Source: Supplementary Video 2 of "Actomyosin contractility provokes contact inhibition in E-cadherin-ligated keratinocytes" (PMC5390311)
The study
The authors culture human HaCaT keratinocytes, sparse or confluent, and test how actomyosin activity and E-cadherin cell-cell adhesion bear on proliferation, using drugs, antibodies, shRNA and magnetic beads.

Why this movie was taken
It is the drug-treated half of a pair of live recordings; the other half shows cells given only the solvent, DMSO. Wild-type HaCaT cells were seeded at confluent density (10 × 10^4 cells/cm2) on a collagen-coated surface, cultured for 40 h, then pre-treated for 6 h with 100 µM blebbistatin, which inhibits myosin II ATPase activity. Filming then began with the drug still present. Single panel, phase contrast, greyscale, no fluorescent marker; 20× air objective, 37 °C, far-red illumination to limit phototoxicity and drug deactivation. One image every 5 min for 35 h (421 frames), played at 25 frames per second. No clock or scale bar is visible in the first and last frames.

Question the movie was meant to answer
How do cells in a confluent sheet behave over time with myosin II inhibited, and does cell division differ from that in the solvent control?

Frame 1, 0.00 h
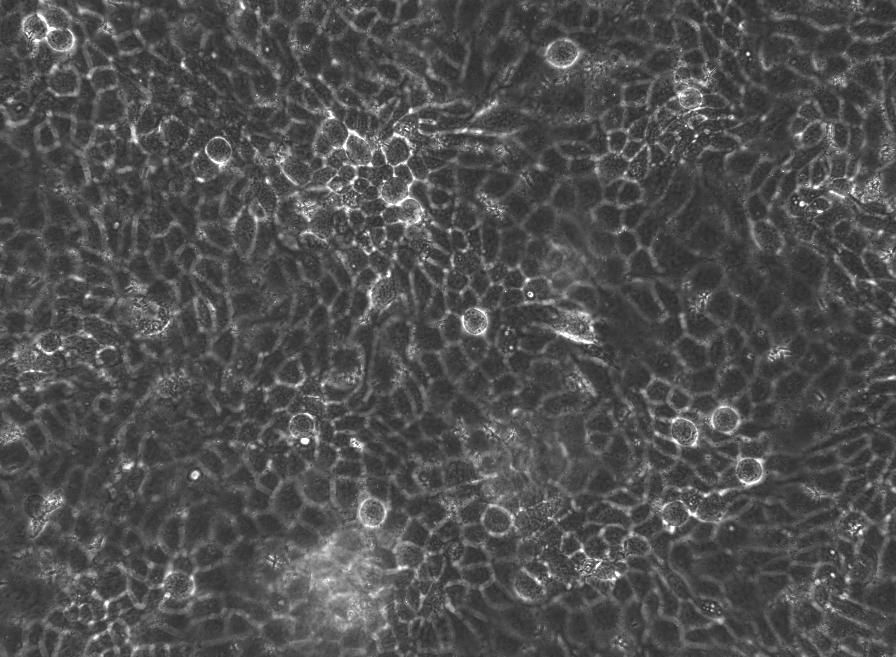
HaCaT keratinocytes have formed a continuous epithelial sheet on collagen, each cell sealed to its neighbours along borders that stand out by phase contrast. In such sheets E-cadherin joins neighbouring cells and connects through catenins to cortical actin, on which myosin II pulls, so junctions carry tension that helps set cell shape and packing. In many epithelia crowding restrains proliferation, and the experiment asks whether that restraint needs myosin II activity. Blebbistatin holds myosin II in a state that binds actin only weakly, so contractility should already be low after 6 h. The same motor drives the cleavage furrow, so entry into mitosis and successful separation of daughters must be judged separately.

The sheet is still cohesive, with no open gaps evident: lowering contractility has not broken it apart. Packing is uneven, from tight clusters of small polygonal cells to broad, flat cells with faint borders, and some stretches hold elongated cells. Without the control, I cannot assign these shapes to the drug. Roughly a dozen cells are round and bright-edged, including a touching pair. Many are probably in mitosis, but detaching or dying cells can look similar, and only following each one will show whether it divides.

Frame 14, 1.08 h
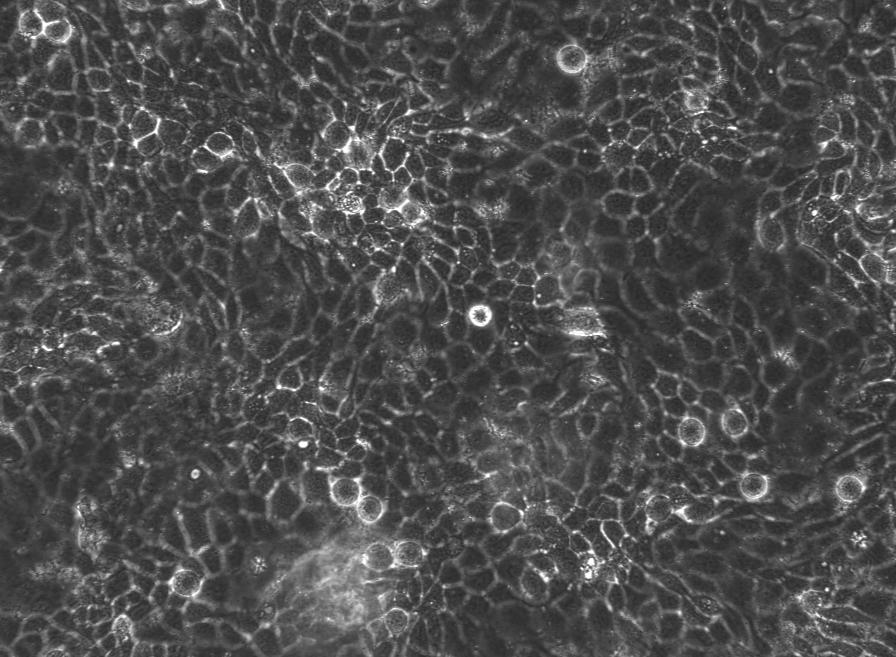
HaCaT cells are still rounding up within a sheet that stays joined, so myosin II inhibition has not stopped what look like new mitotic entries. Near the group of three round cells, a flat neighbour becomes a bright-edged sphere between about 0.5 and 0.9 h, and further round cells appear elsewhere. In other cells, mitotic rounding combines loosened adhesion, osmotic swelling and cortical tension; here the first two, with residual myosin activity, probably suffice. Some newly round cells sit in touching pairs, but I see no clear furrow, so they could be daughters or neighbours rounding independently.

The original three stay round for the whole hour without visibly dividing. That could mean slow mitosis or failing cytokinesis, but it is too early to tell. One round cell near the centre stays unchanged until 0.92 h, then abruptly looks smaller and more refractile by 1.08 h. It may be dying or lifting out of the layer, so round cells cannot simply be counted as divisions.

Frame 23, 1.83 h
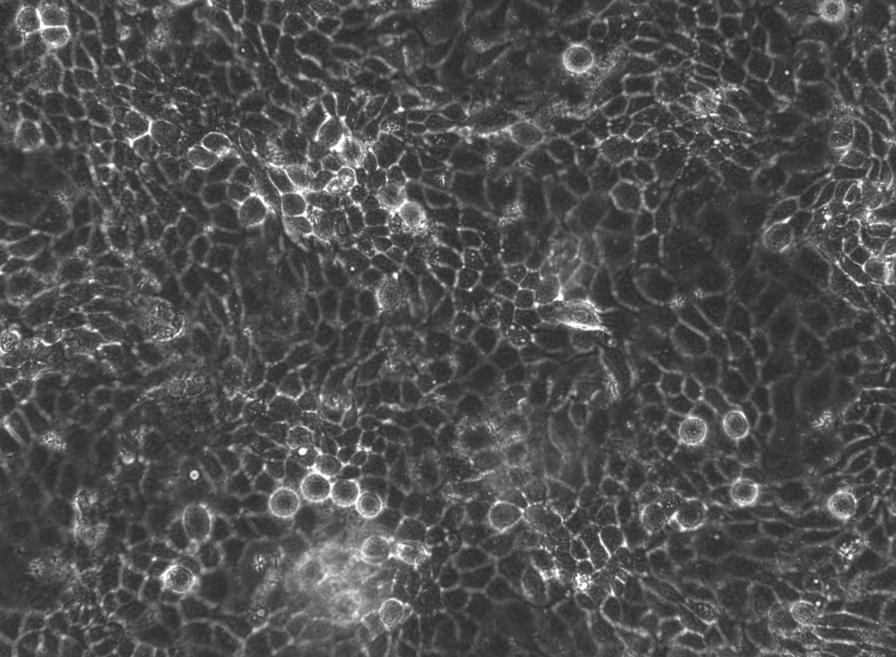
The central refractile HaCaT cell is almost certainly dead: it stays small and bright until 1.33 h, then by 1.50 h is larger, granular and dull, and it fades against the sheet by 1.83 h. That abrupt loss of phase contrast fits membrane rupture and leakage of cytoplasm better than mitotic exit, which supports the earlier suspicion of death. The sheet shows no gap there.

Mitotic-type rounding continues. Beside an existing round pair, two polygonal cells become spheres between about 1.17 and 1.33 h, forming a row of four. They arise from separate flat cells, so touching round cells need not be daughters. Nearby, an elongated cell draws in to an oval more slowly.

The group of three remains round after 1.8 h without a visible furrow, making delayed mitosis or blocked cytokinesis more plausible. In the corner, the border of one member of the round pair straightens and brightens by 1.83 h, but it faces a third cell that has been there since the start, and the round cell keeps its size. This is probably two neighbours pressing together, not a furrow.

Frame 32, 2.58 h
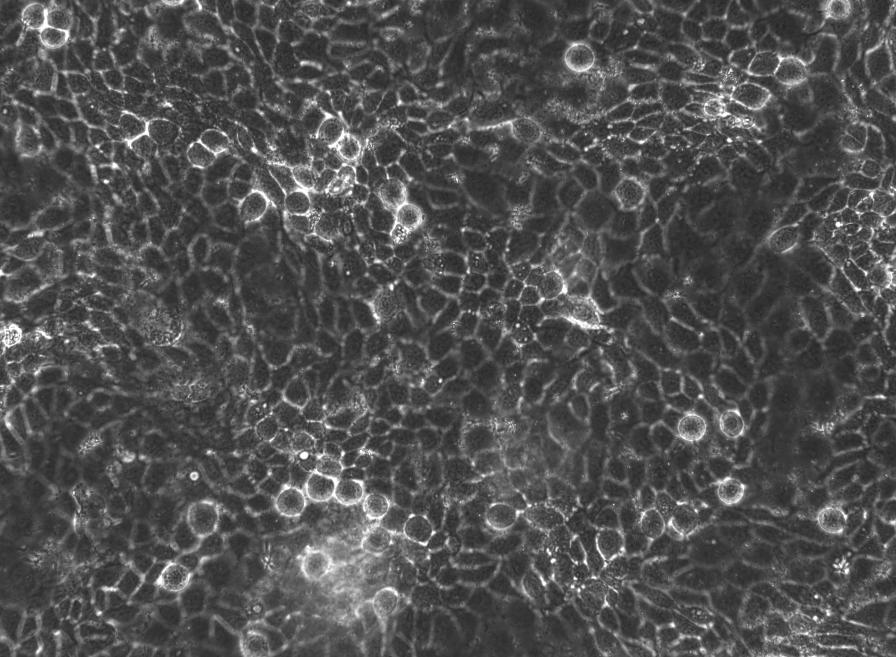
HaCaT cells are entering a rounded, mitotic-like state faster than they leave it, which suggests that exit or cytokinesis, rather than entry, is the slow step with myosin II inhibited. A cell in the hazy patch below the row of four rounds up by about 2.0 h. Another joins the row's end by 2.58 h, and two polygonal cells in the upper-right cluster round up between about 2.2 and 2.5 h. The earlier oval cell is now nearly spherical, so some cells round slowly, perhaps because cortical contractility is low or neighbours hold them.

The row of four has stayed round for over an hour without a clear furrow, and the group of three also shows no convincing separation. In the corner, the straight border persists between one round cell and the third cell beside it; both keep their own outlines and sizes, as expected of a contact between neighbours rather than of cleavage. So no followed cell has yet furrowed convincingly. The sheet stays continuous throughout.

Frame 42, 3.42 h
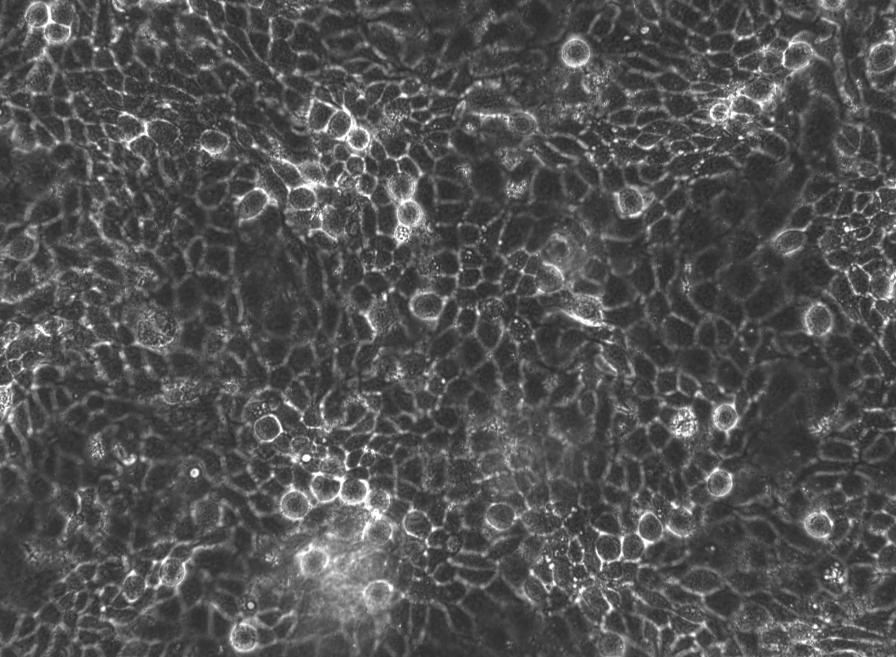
HaCaT cells now leave the round state in at least two ways, so the earlier round cells cannot be read simply as a queue awaiting division. In the lower-left part of the sheet, a large round cell loses its bright edge from about 2.75 h and flattens within roughly half an hour, with no visible furrow. It probably exited mitosis without cytokinesis, as expected if myosin II cannot drive the furrow, but its nuclei are unresolved.

Right of centre, one of three nearby round cells shrinks and brightens by 2.83–3.00 h, then turns granular by 3.08–3.17 h: the sequence seen in the earlier death. At upper left, one partner of a touching pair turns hazy and granular at 2.75 h and is gone by 3.08 h, leaving the other intact, so it probably died rather than respread. These deaths could reflect mitotic stress, drug toxicity or ordinary turnover.

Entry continues: a polygonal cell near the centre rounds between about 2.83 and 3.25 h, and an elongated cell at the far right rounds too. Most of the row of four stays round, and no gap opens.

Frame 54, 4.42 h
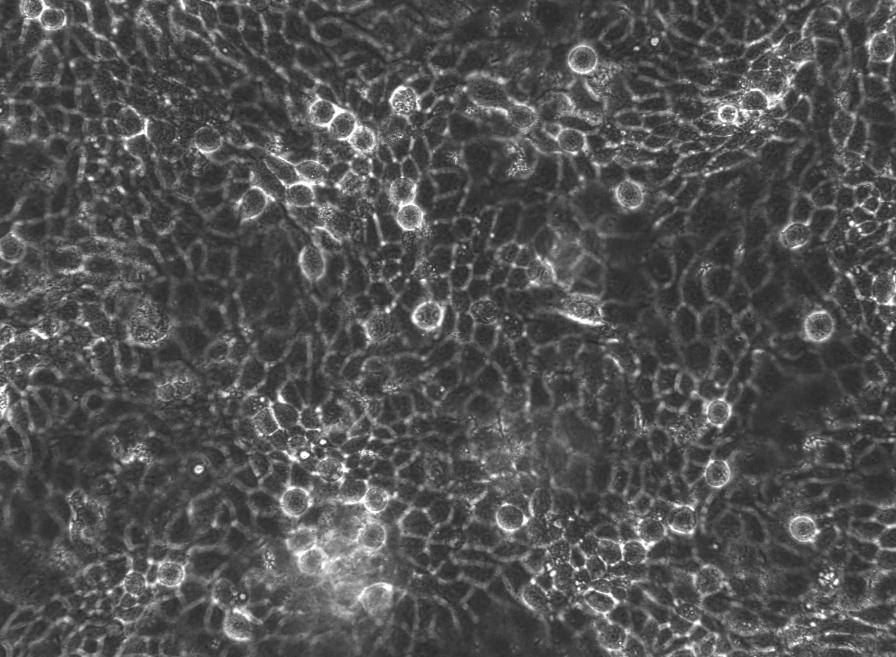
HaCaT cells are now respreading after prolonged rounding while others round up, so the rounded state is not a permanent arrest. In the row of four, the middle two lose their bright edges and settle into polygonal outlines between about 3.75 and 4.42 h, while the outer two stay round; a touching pair in the lower right also flattens. One of the middle cells first widens and dents on one side at about 3.4–3.7 h, perhaps a weak one-sided furrow that goes no further; the others show none. The likeliest reading is mitotic exit with failed cytokinesis, which could leave binucleate or polyploid cells, but without visible nuclei this remains inference.

Entry continues: near the top centre, an elongated cell rounds from about 3.9 h, and another, left of centre, shortens into an oval by 4.42 h.

The granular cell right of centre fades by 3.75 h, supporting death. A second granular cell, upper centre, becomes bright and knobbly between 4.08 and 4.42 h without first forming a smooth sphere, so it is probably dying rather than dividing. The corner cells stay round, and no gap opens.

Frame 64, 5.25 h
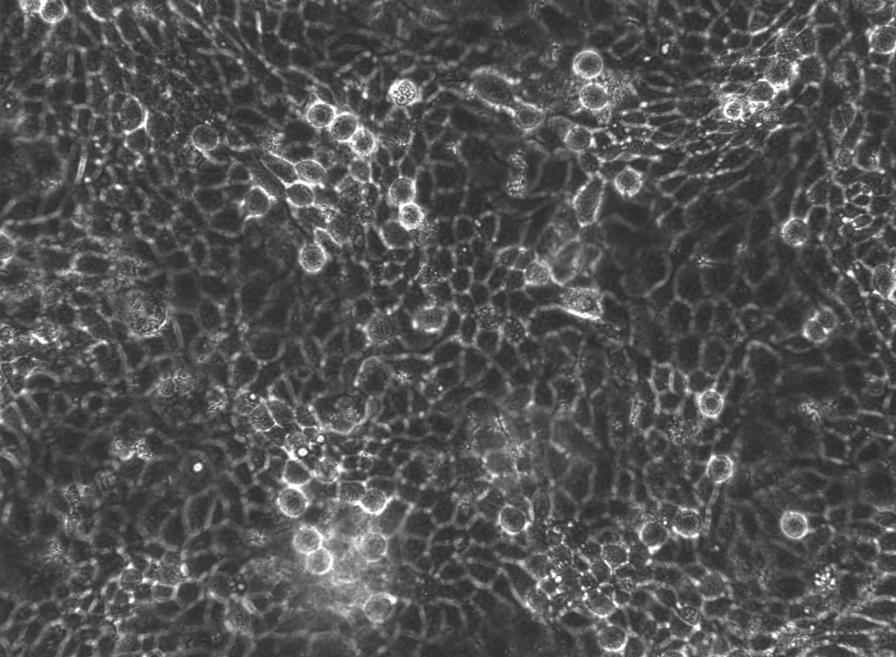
One HaCaT cell at the far right now gives the clearest furrow so far, showing that myosin II inhibition has not abolished cleavage. The sphere lengthens at about 4.67 h, indents at its waist by 4.83 h and is two-lobed by 5.00–5.25 h. Lengthening then pinching fits anaphase followed by furrow ingression, probably driven by residual myosin II and actin remodelling. The lobes still touch, so neither abscission nor a later regression can be judged.

Other cells leave the round state without a visible furrow. The round cell near the centre, spherical for a little over an hour, lengthens at about 4.6 h and then dulls by 5.25 h, as if it elongated in anaphase but never pinched; one at lower left flattens too. Division outcomes look mixed, and flattening still fits failed cytokinesis, but nuclei are unresolved.

Entry continues: a cell below the top-centre sphere rounds up between about 4.58 and 4.83 h, and the oval left of centre becomes nearly spherical. The upper-centre dying cell stays bright and knobbly, without dividing.

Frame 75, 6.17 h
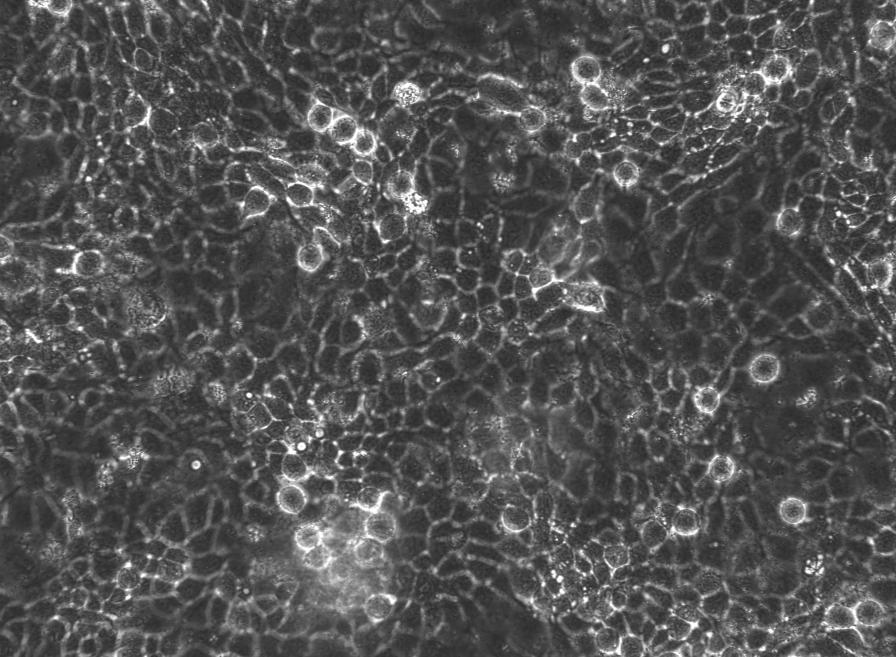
Cleavage in the far-right HaCaT cell now fails: its two lobes merge again as the waist smooths between about 5.42 and 5.67 h, and the cell flattens into the sheet by 6.17 h. So furrowing can start with myosin II inhibited, but here the ingression was not held. Residual contractility was probably too weak to complete or stabilise the furrow before mitotic exit and respreading. The result is probably one binucleate cell, though its nuclei are unresolved. This strengthens the earlier inference that cells flattening without a visible furrow are failing cytokinesis.

Rounding still works. Just below, a broad, flat cell draws in from about 5.5 h and is a smooth sphere by 6.0 h; another rounds up at far left, and a touching pair appears near the lower-right corner. Meanwhile, a round cell below the row of four turns knobbly and granular from about 5.67 h, another probable death. The sheet remains closed.

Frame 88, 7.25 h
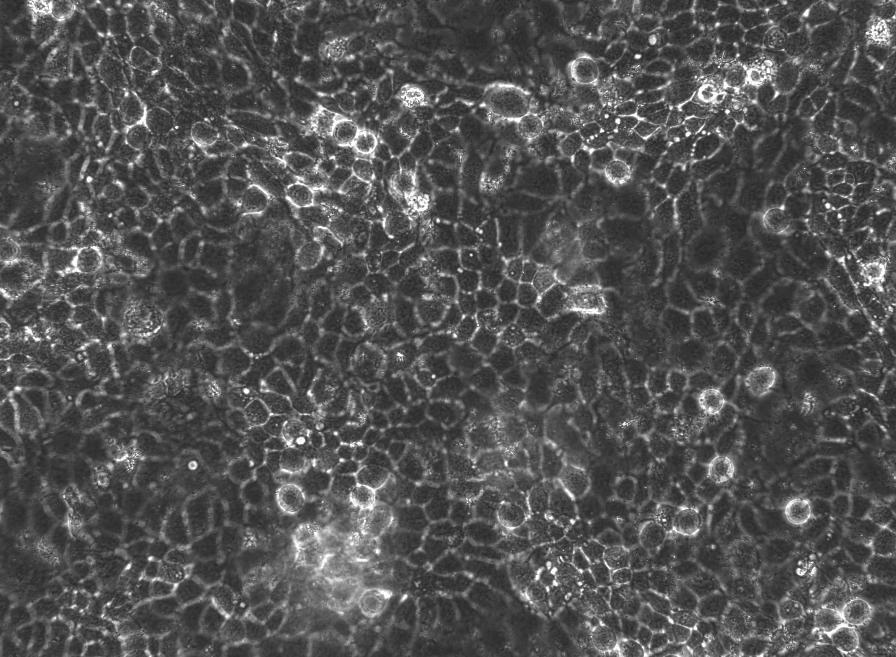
More HaCaT cells now leave the round state by death or respreading than by visible division. The upper-left chain of three round cells loses one end member, which turns granular from about 6.67 h. Round cells at the upper-right edge and in the upper-right cluster go the same way by about 6.9 h, repeating the earlier death sequence. Prolonged mitosis can trigger apoptosis in other cells, but blebbistatin toxicity or ordinary turnover remains possible, and without the control I cannot say whether these deaths are excessive.

Others respread: the lower partner of the top-centre pair and a round cell below the chain lose their bright edges without a visible furrow, which probably means further failed cytokinesis.

The broad cell that became a sphere by 6.0 h holds that shape for about an hour, then lengthens slightly by 7.25 h. This may be anaphase elongation, but it has no furrow yet. Near the top centre, a long cell swells into a plump oval, so rounding continues while the sheet stays closed.

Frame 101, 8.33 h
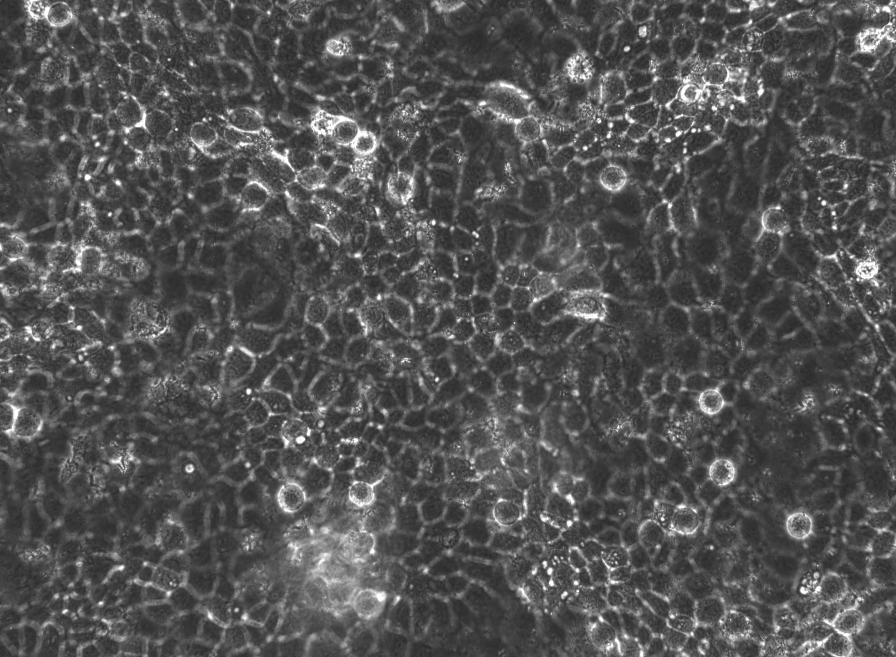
HaCaT cells keep leaving the rounded state without dividing. The sphere that lengthened slightly by 7.25 h begins to lose its bright edge by about 7.4 h and is dull by 7.83 h, never forming a clear furrow, so that lengthening did not lead to visible cleavage. It stayed round for under two hours, probably exiting mitosis with cytokinesis blocked. One member of the lower-right pair also flattens, while its partner and a third cell that rounded beside them stay spherical; a round cell at left fades into the sheet by 8.33 h. Touching cells thus exit independently.

Other cells stay round far longer. The two spheres just above the hazy patch, probably the outer members of the old row of four, have now held for several hours, which suggests mitotic delay or loss of viability. At top centre, a round cell is smooth until 8.17 h, then abruptly granular, as in earlier deaths.

Entry continues, with a rounded pair at the left edge by 7.83 h and another sphere near the upper-left corner by 8.17–8.33 h. The plump oval near top centre has narrowed rather than rounded, so its swelling need not mean mitosis. The sheet stays closed.

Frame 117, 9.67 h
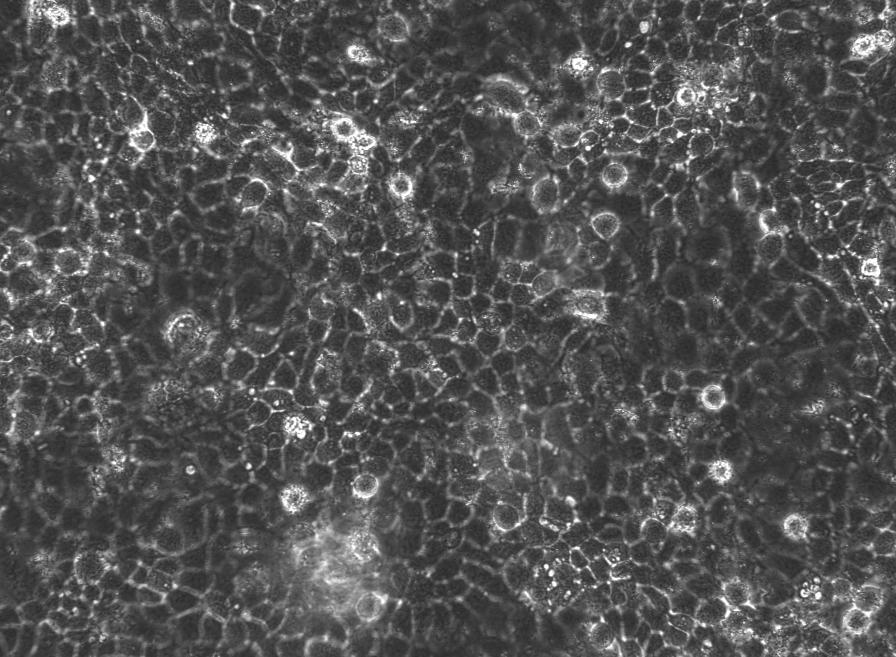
HaCaT cells held round for hours are now mostly dying, which makes prolonged rounding look like a route to death as well as to respreading. One of the two spheres above the hazy patch tightens and brightens by about 9.4 h, then turns granular by 9.67 h, while its partner stays round. Two lower-right spheres do the same, shrinking from about 8.75 and 9.25 h. Shrinkage before loss of smooth outline fits apoptosis, perhaps triggered by mitotic delay, though drug toxicity is not excluded. Cells in and beside the upper-left chain also turn granular.

The left-edge pair instead loses its bright edges by about 9.25 h and respreads without a visible furrow, probably another failed cytokinesis.

Entry persists: an arched cell right of top centre becomes a sphere between 9.42 and 9.67 h, and nearby cells draw into ovals. At left, an unusually large, granular cell rounds up slowly; it may be detaching or dying rather than entering mitosis. The sheet stays closed.

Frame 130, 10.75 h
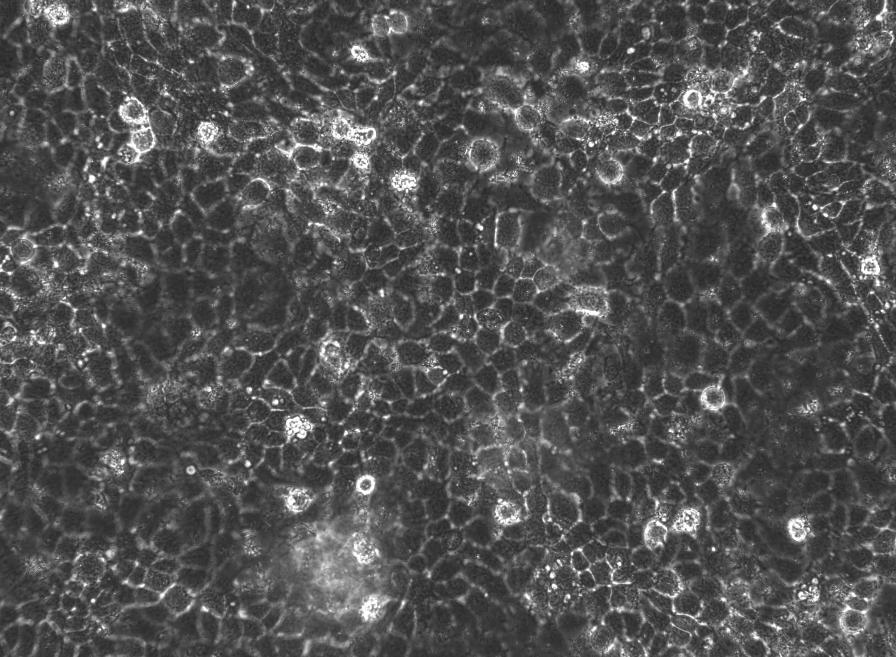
One HaCaT cell at the top edge has begun cleaving, the clearest furrow since the far-right failure. It is a single sphere at 10.42 h, then two touching lobes by 10.58–10.75 h. The movie does not show what drives the furrow: residual contractility is likely, but simulations suggest that traction by protruding cells can also start ingression (PMC3343096). Given the earlier regression, these lobes cannot yet be counted as daughters.

The large granular cell at left was detaching, not entering mitosis: it shifts slightly until 10.42 h, then moves several cell widths by 10.58 h and further by 10.75 h. Such jumps fit a loose cell drifting above the sheet, and the epithelium beneath is intact.

Death continues among long-rounded cells. The surviving sphere above the hazy patch shrinks sharply between 10.42 and 10.58 h, as its partner did, and other round cells turn granular. One sphere right of centre instead flattens by about 10.6 h without a visible furrow, probably failing cytokinesis.

Meanwhile, a large sphere forms near the top centre by 10.58 h, so rounding persists.

